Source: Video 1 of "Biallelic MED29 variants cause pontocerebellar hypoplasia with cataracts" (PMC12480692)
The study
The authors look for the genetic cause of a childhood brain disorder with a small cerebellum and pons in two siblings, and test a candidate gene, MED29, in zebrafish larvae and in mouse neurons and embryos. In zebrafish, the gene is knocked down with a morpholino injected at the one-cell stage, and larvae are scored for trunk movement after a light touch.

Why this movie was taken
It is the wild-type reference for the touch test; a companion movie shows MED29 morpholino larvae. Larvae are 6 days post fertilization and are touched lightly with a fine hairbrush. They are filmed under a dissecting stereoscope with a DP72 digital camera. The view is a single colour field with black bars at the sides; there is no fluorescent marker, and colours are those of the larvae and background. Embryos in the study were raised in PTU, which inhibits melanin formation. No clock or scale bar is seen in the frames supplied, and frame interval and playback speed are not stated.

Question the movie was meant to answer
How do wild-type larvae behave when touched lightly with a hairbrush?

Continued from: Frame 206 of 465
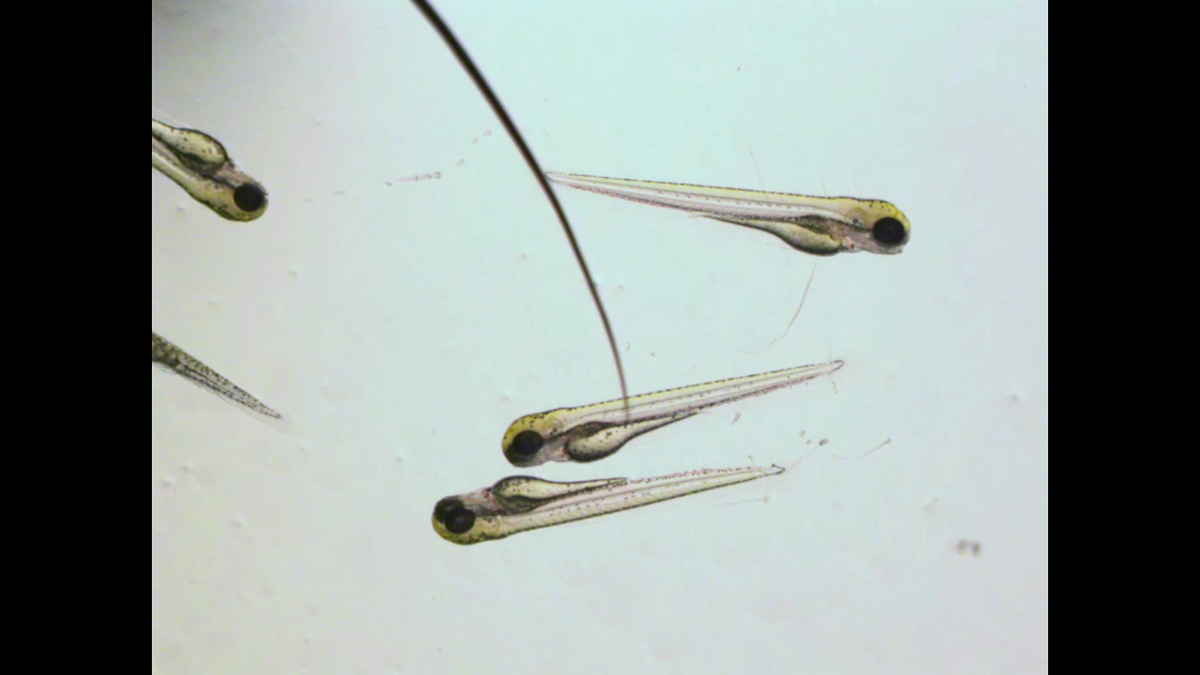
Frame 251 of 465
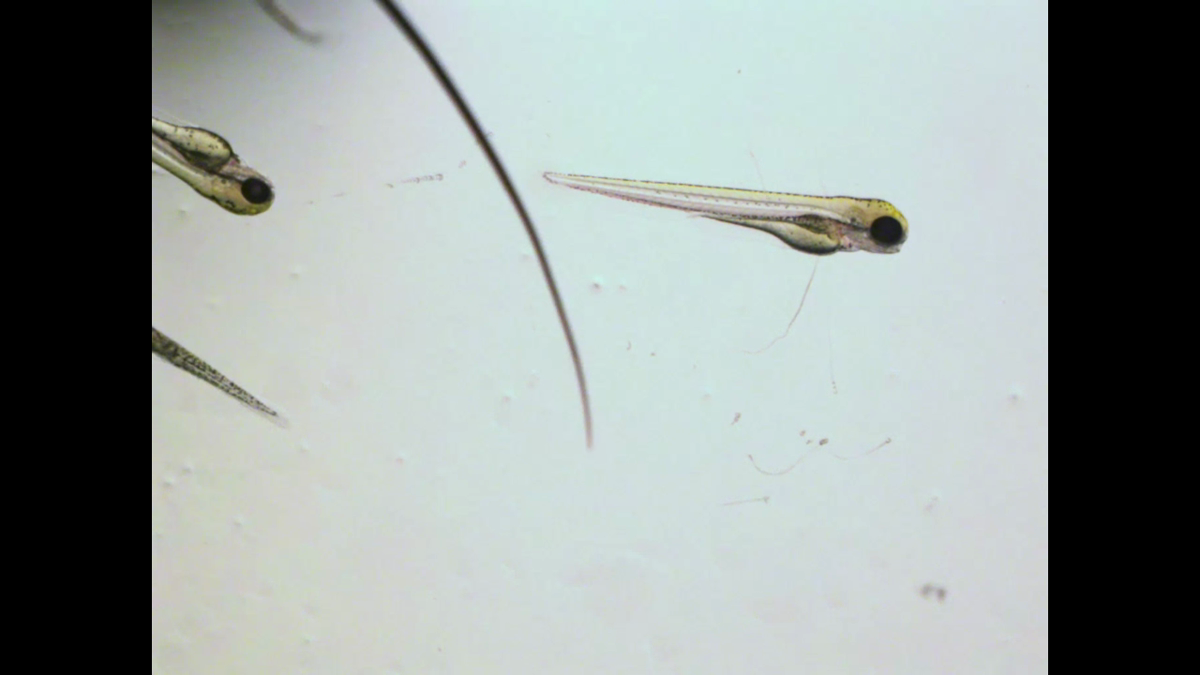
The touch response has fired: both paired larvae swim away, so the pathway from skin to trunk muscle works in these wild-type animals. The hair first slides headward along the upper larva's flank, then pushes its front end against its neighbour while the trunk stays straight, a passive pivot and the first clear sign of loaded skin.

In the next new image, about four frames later, both have left their places. One is caught mid-swim as a blurred S, front end leading toward the field's edge beside the larva whose head is in view, already more than a body length from where either head lay. Its front half curves one way and its tail the other, as when bends travel down the trunk by alternating contraction of the two sides. The other shows only a curved, blurred tail leaving at the opposite side. Which larva is which cannot be told, and the first bend and its latency fall between images. The first escapee's tail is still curved at the edge afterwards, with shading of the water surface beside it.

The slow push is tolerated briefly, so the trigger was probably stronger or faster indentation that recruited trunk touch neurons. In other work, these can drive the turn through circuits within the cord as well as recruiting hindbrain reticulospinal neurons (PMC4904276). The lower larva was probably triggered by its neighbour, whose head closes against its belly and seems to roll it, or by the wake of that escape. The solitary larva stays put and the partly visible ones barely shift, arguing for a local stimulus.

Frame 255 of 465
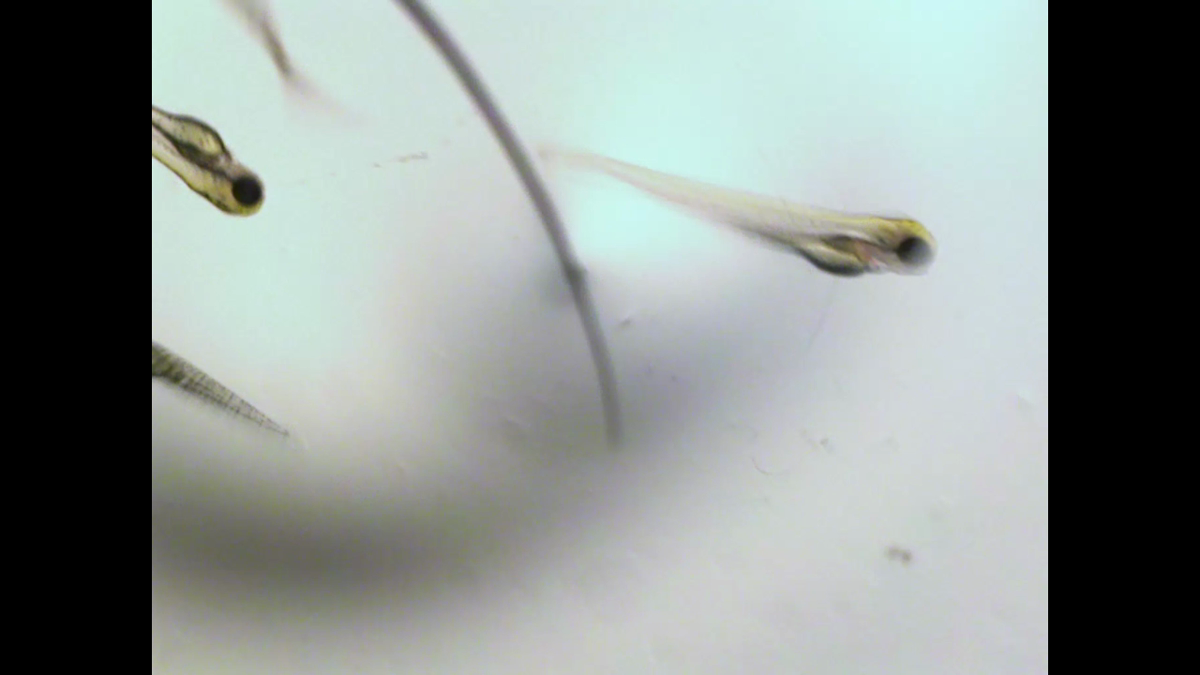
One escapee is out of view and the other shows only its tail, so their response was more than a brief twitch and carried both clear of the hair. The solitary larva shows no clear escape of its own. Broad bright and shaded bands now cross the field, as expected of a deformed water surface, probably from the hair being withdrawn; a wake from the escapes may add to it.

The solitary larva's head appears to advance, but its tail tip does not follow, so the whole body looks stretched. Swimming would not lengthen a larva, whereas refraction would, and nearby debris shifts in a different direction. Its slightly curved, blurred tail is therefore poor evidence of a tail beat, although a small movement could be hidden.

The tail at the field's edge belongs to the larva that swam out on that side, because it has been there in each new image since the swim. Its curvature has changed again, which could be continuing tail beats, and its lingering suggests the larva has slowed just outside the field. It also reaches farther in, tip first, more likely from refraction or a turn than from forward swimming. The partly visible larvae remain, so this surface disturbance triggers no obvious group startle.

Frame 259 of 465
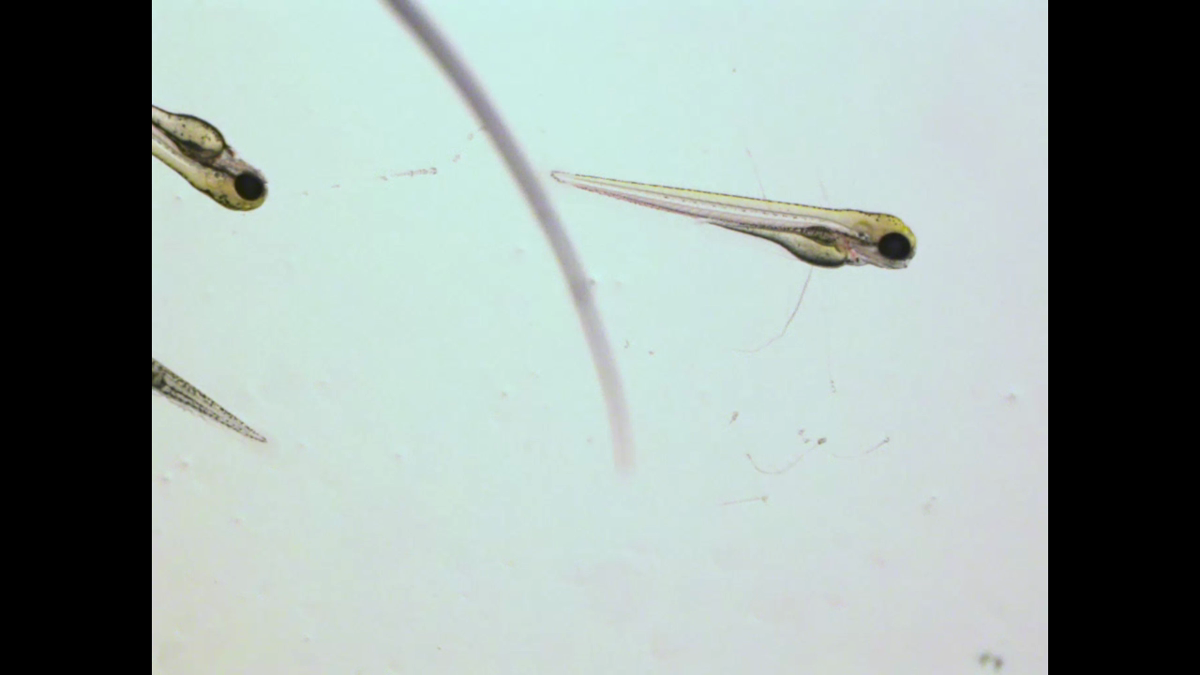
The touched pair have now both gone from view, while the larvae left behind show no bend, so the escape circuit has visibly fired only in the pair. The bright and shaded bands are gone, and the solitary larva is back to a normal length with a sharp, straight trunk. Its muscles therefore did not produce the stretched, curved shape of the previous frame, which supports refraction. It lies slightly farther headward than before the disturbance, by a few percent of its length and with its tail moved along too. The tail-only larva is carried mostly sideways by less than a tenth of a body length without bending. Moving water is the simplest cause of both.

The hair is blurred again and casts no surface distortion, so it has probably been lifted out of the water. That withdrawal would disturb the lateral line and inner ear, yet no bystander visibly escapes, which again points to local touch or close contact as the effective trigger.

The escapee's tail has left the field's edge. The larva probably swam or drifted farther off, but refraction had also distorted the last view, so continued swimming is unproven.

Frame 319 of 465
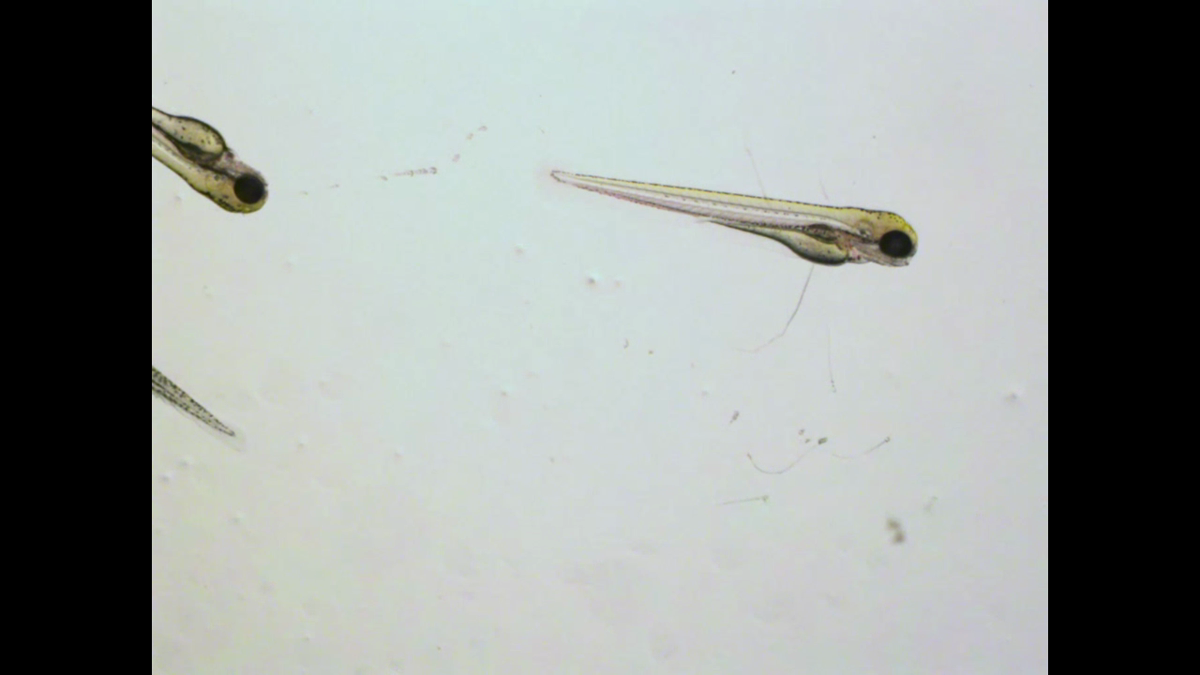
The escape circuit of the remaining larvae stays silent, and the two escapees do not return, so their swim carried them out of the field. The hair passes over the solitary larva's tail, its tip pauses beside the back between mid-trunk and head, then it retreats and leaves the field. During the pause the larva's head dips away from the hair by about three percent of its length, pivoting about the tail, and comes back in the next new image. Its trunk stays straight and undented throughout, and the tail-only larva, far from the hair, dips and returns with it. Rocking water therefore explains the movement better than a push or a muscle contraction. The hair is blurred and no meniscus shading appears, so it was probably in air. This is another near miss, not a failed response, and this larva's touch sensitivity is still untested.

The larva visible only by its tail slides slowly headward, mostly early in the interval and then more slowly, and turns a few degrees without bending. Floating debris drifts in a similar direction and also slows, so settling water explains this better than tail beats. The hair's moving shadow again triggers no visible startle, which continues to favour local mechanical contact as the effective stimulus.

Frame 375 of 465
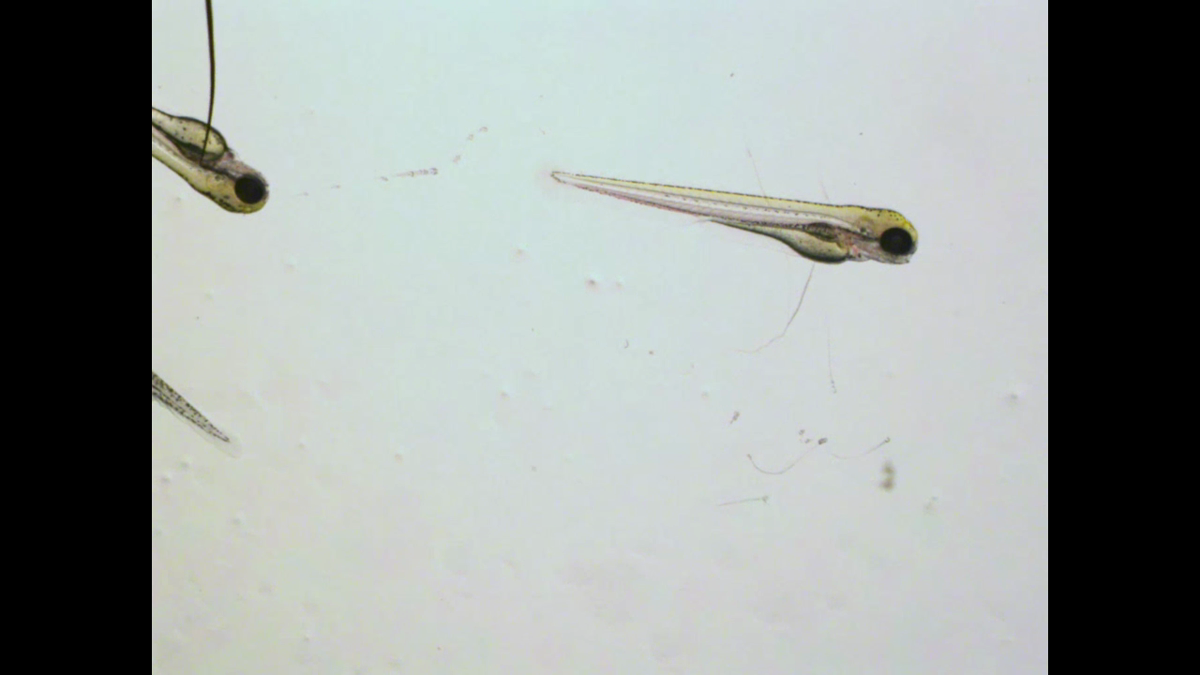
The escape circuit of the larva whose head and yolk are in view stays silent, although the hair is now in the water and skin touch is possible. The hair first meets the surface over the head, where the eye briefly looks shrunken and displaced. It then withdraws with a dark meniscus around its shaft, and the eye is normal again, so the change was refraction rather than an eye or head movement. As before, breaking the surface triggers no visible bend.

The hair returns sharp and free of shading, and its tip slides from just behind the eye to the front of the yolk, a path from probable trigeminal territory toward skin supplied by trunk touch neurons. The head does not pivot and the yolk outline is not dented, so any contact is probably too light or gradual to recruit the escape neurons. The earlier pair also tolerated the hair until one was pushed, so silence here is not yet a failed response. The solitary larva remains still.

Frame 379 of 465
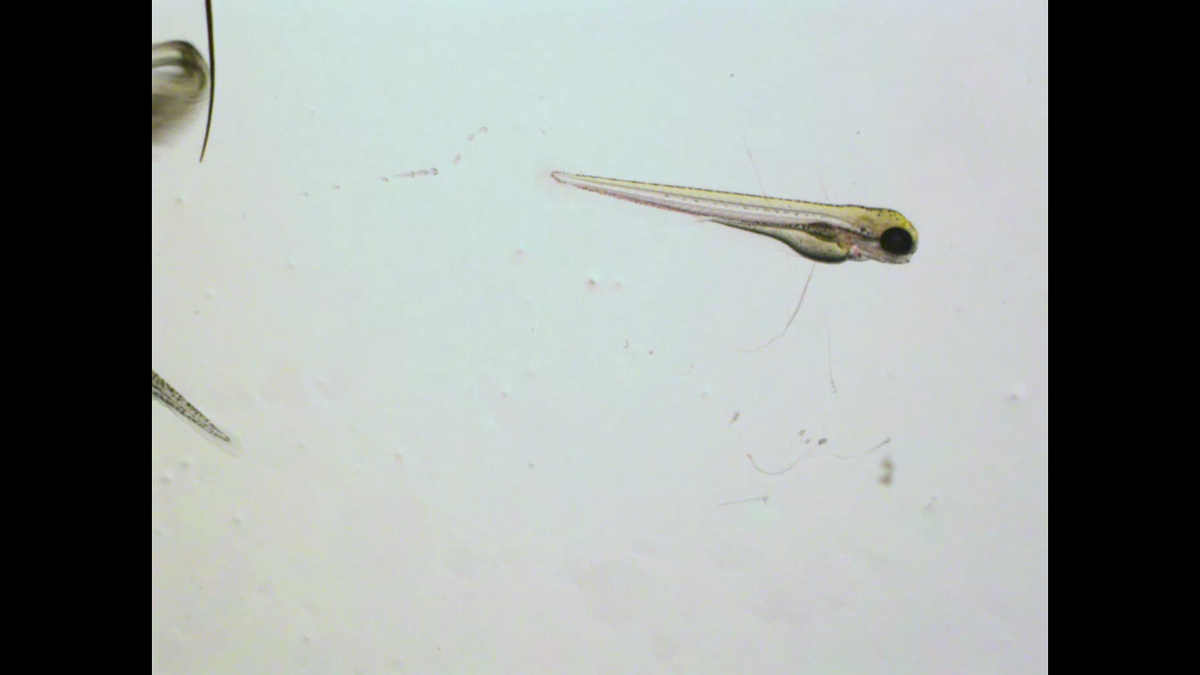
The escape circuit of the larva under the hair has now fired, and here the trunk is caught in a tight bend close to its resting place. The larva holds its posture until a single frame step, when its head leaves its resting place and its body becomes a blurred, tightly curved arch beside the hair. Passive pushing would not fold a larva this sharply while the hair stays almost still, so fast contraction of trunk muscle on one side, as in a C-shaped escape bend, is the likely cause. The eye cannot be made out, so the direction of the turn is uncertain.

The tip had rested between head and yolk, so trigeminal or anterior trunk touch neurons were probably recruited by a small press too slight to see; a spontaneous start is less likely. The last note's view that contact was too weak therefore needs revising: it probably reached threshold soon after. The solitary and tail-only larvae stay still, again pointing to a local trigger.

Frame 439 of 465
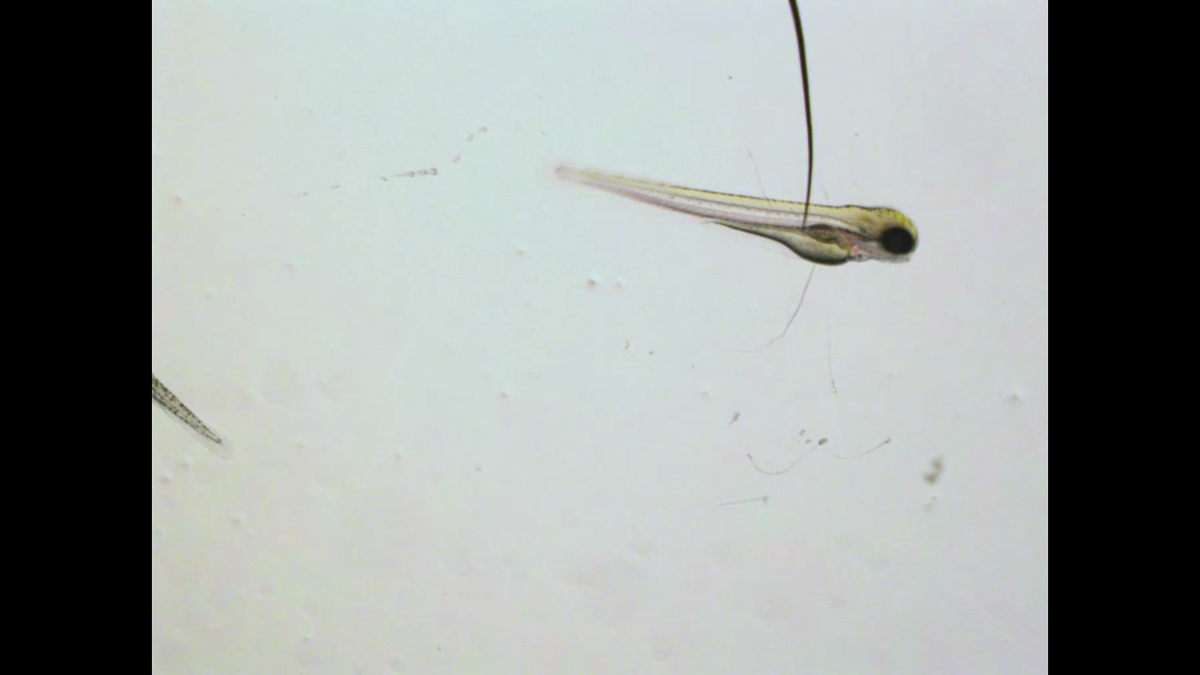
The larva caught bending has left the field by the next sampled moment and does not return, so its sharp bend was followed by displacement, supporting a touch-evoked escape over a brief twitch.

The solitary larva, untested until now, is probably being touched for the first time. The hair enters the water above its back without triggering a visible bend, then the tip slides onto the flank just above the yolk, skin served by trunk touch neurons. The larva stays still at first, then its tail blurs while head and yolk remain sharp and in place, so the tail has probably left the focal plane. As the larva lies on its flank, a sideways bend would carry the tail toward or away from the viewer, so this could be early muscle contraction. Pressing near the yolk could equally lever the tail up passively. Either would suggest loaded skin, but without a swim this is not yet an escape. The tail-only larva shows no bend.

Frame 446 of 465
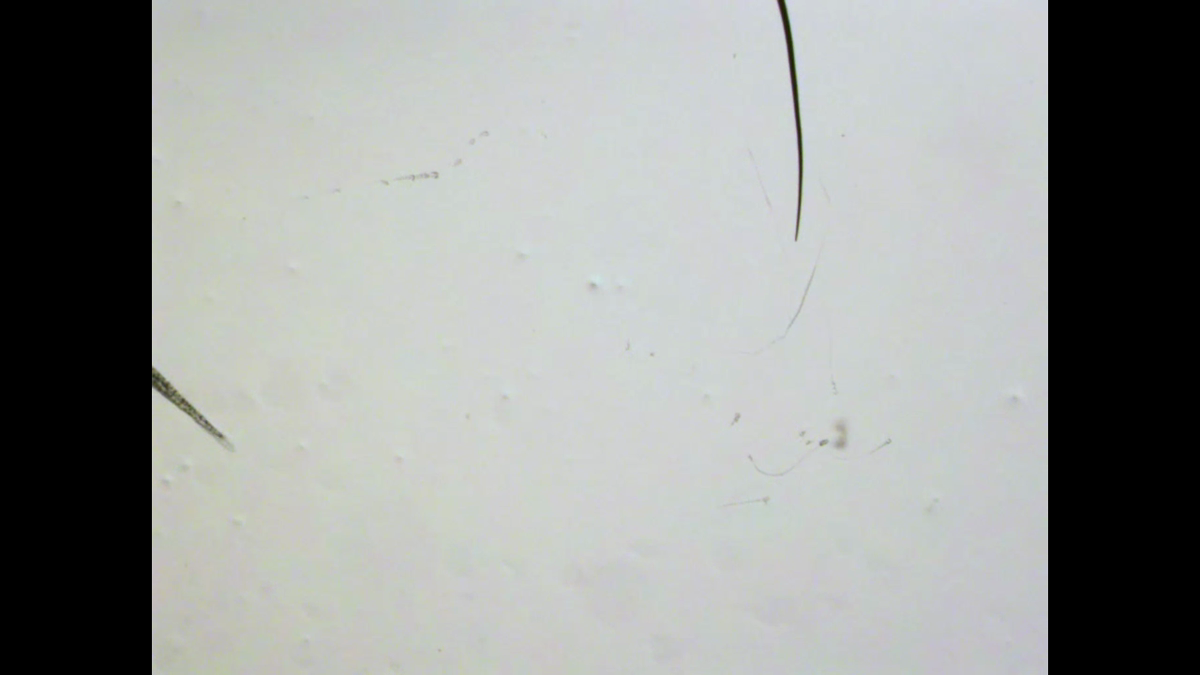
The solitary larva's escape circuit has now fired: it leaves the field entirely between one new image and the next, while the hair stays almost where it was. Neither drift nor pushing by the hair could carry it off so fast, so trunk muscle must have driven the swim. The tip lay over the flank just above the yolk, so trunk touch neurons were probably the input, driving spinal circuits and perhaps hindbrain neurons such as the Mauthner cell or its relatives. The swim itself and its direction are not caught.

The out-of-focus tail belongs to a single image, repeated until the image in which the larva is gone, so it does not show a posture being held. It may be the start of an escape bend out of the focal plane, which its timing favours, or passive levering as the hair pressed and slid slightly tailward. The hair had lain over the flank for several images before this, so any light contact was tolerated before the reflex started, as with the earlier pair.

Broad bright and shaded bands appear with the departure and then fade, and a loose clump of debris shifts, probably in the wake. The tail-only larva rocks by only a few percent of a body length and does not leave, again favouring local touch as the trigger.

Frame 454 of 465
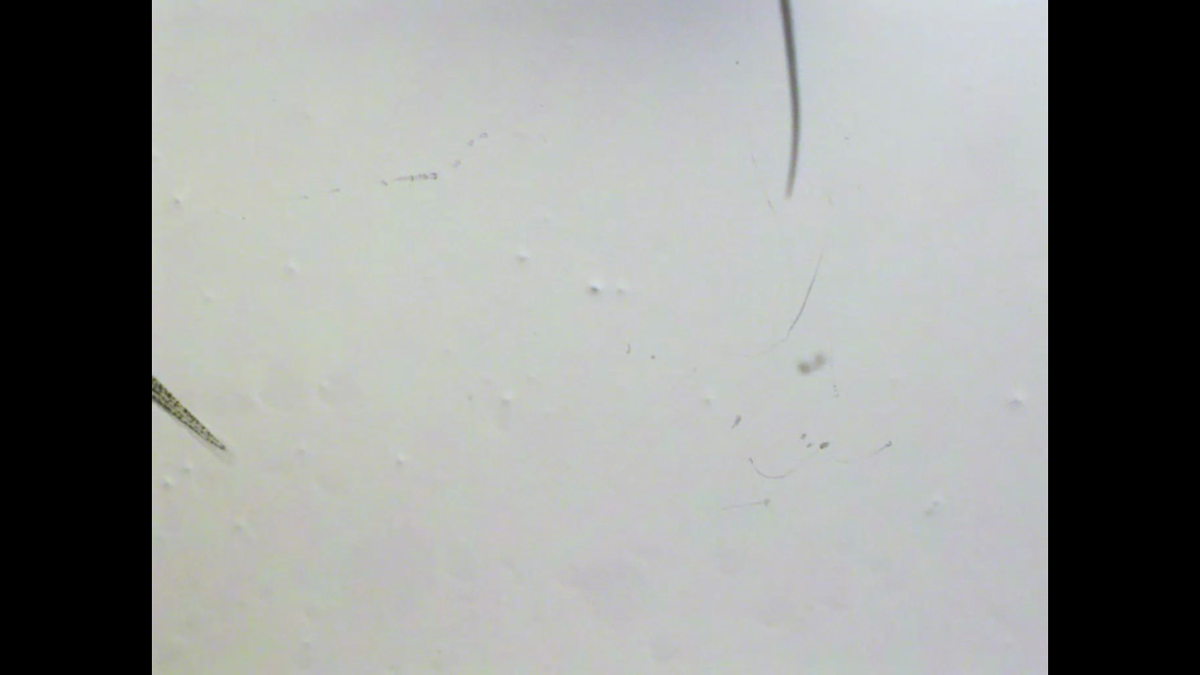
The escape circuit of the one larva still in view stays silent, and the solitary larva does not return, so its swim carried it clear of the stimulus rather than ending in a brief twitch. The visible tail stays straight and shifts only slightly, with no beat, so its trunk muscle appears to be at rest.

The hair first withdraws a little, then turns blurred within a single frame step, probably as it is lifted from the water. The loose clump of debris moves toward it in two steps, the second during the lift, showing that the water is stirred. Any resulting lateral-line or inner-ear input does not trigger a visible bend in the tail-only larva, although that larva is farther from the hair.

Four of the five larvae have now escaped, at least three of them after probable direct touch. The fifth has not been probed, so its stillness is not a failed response.

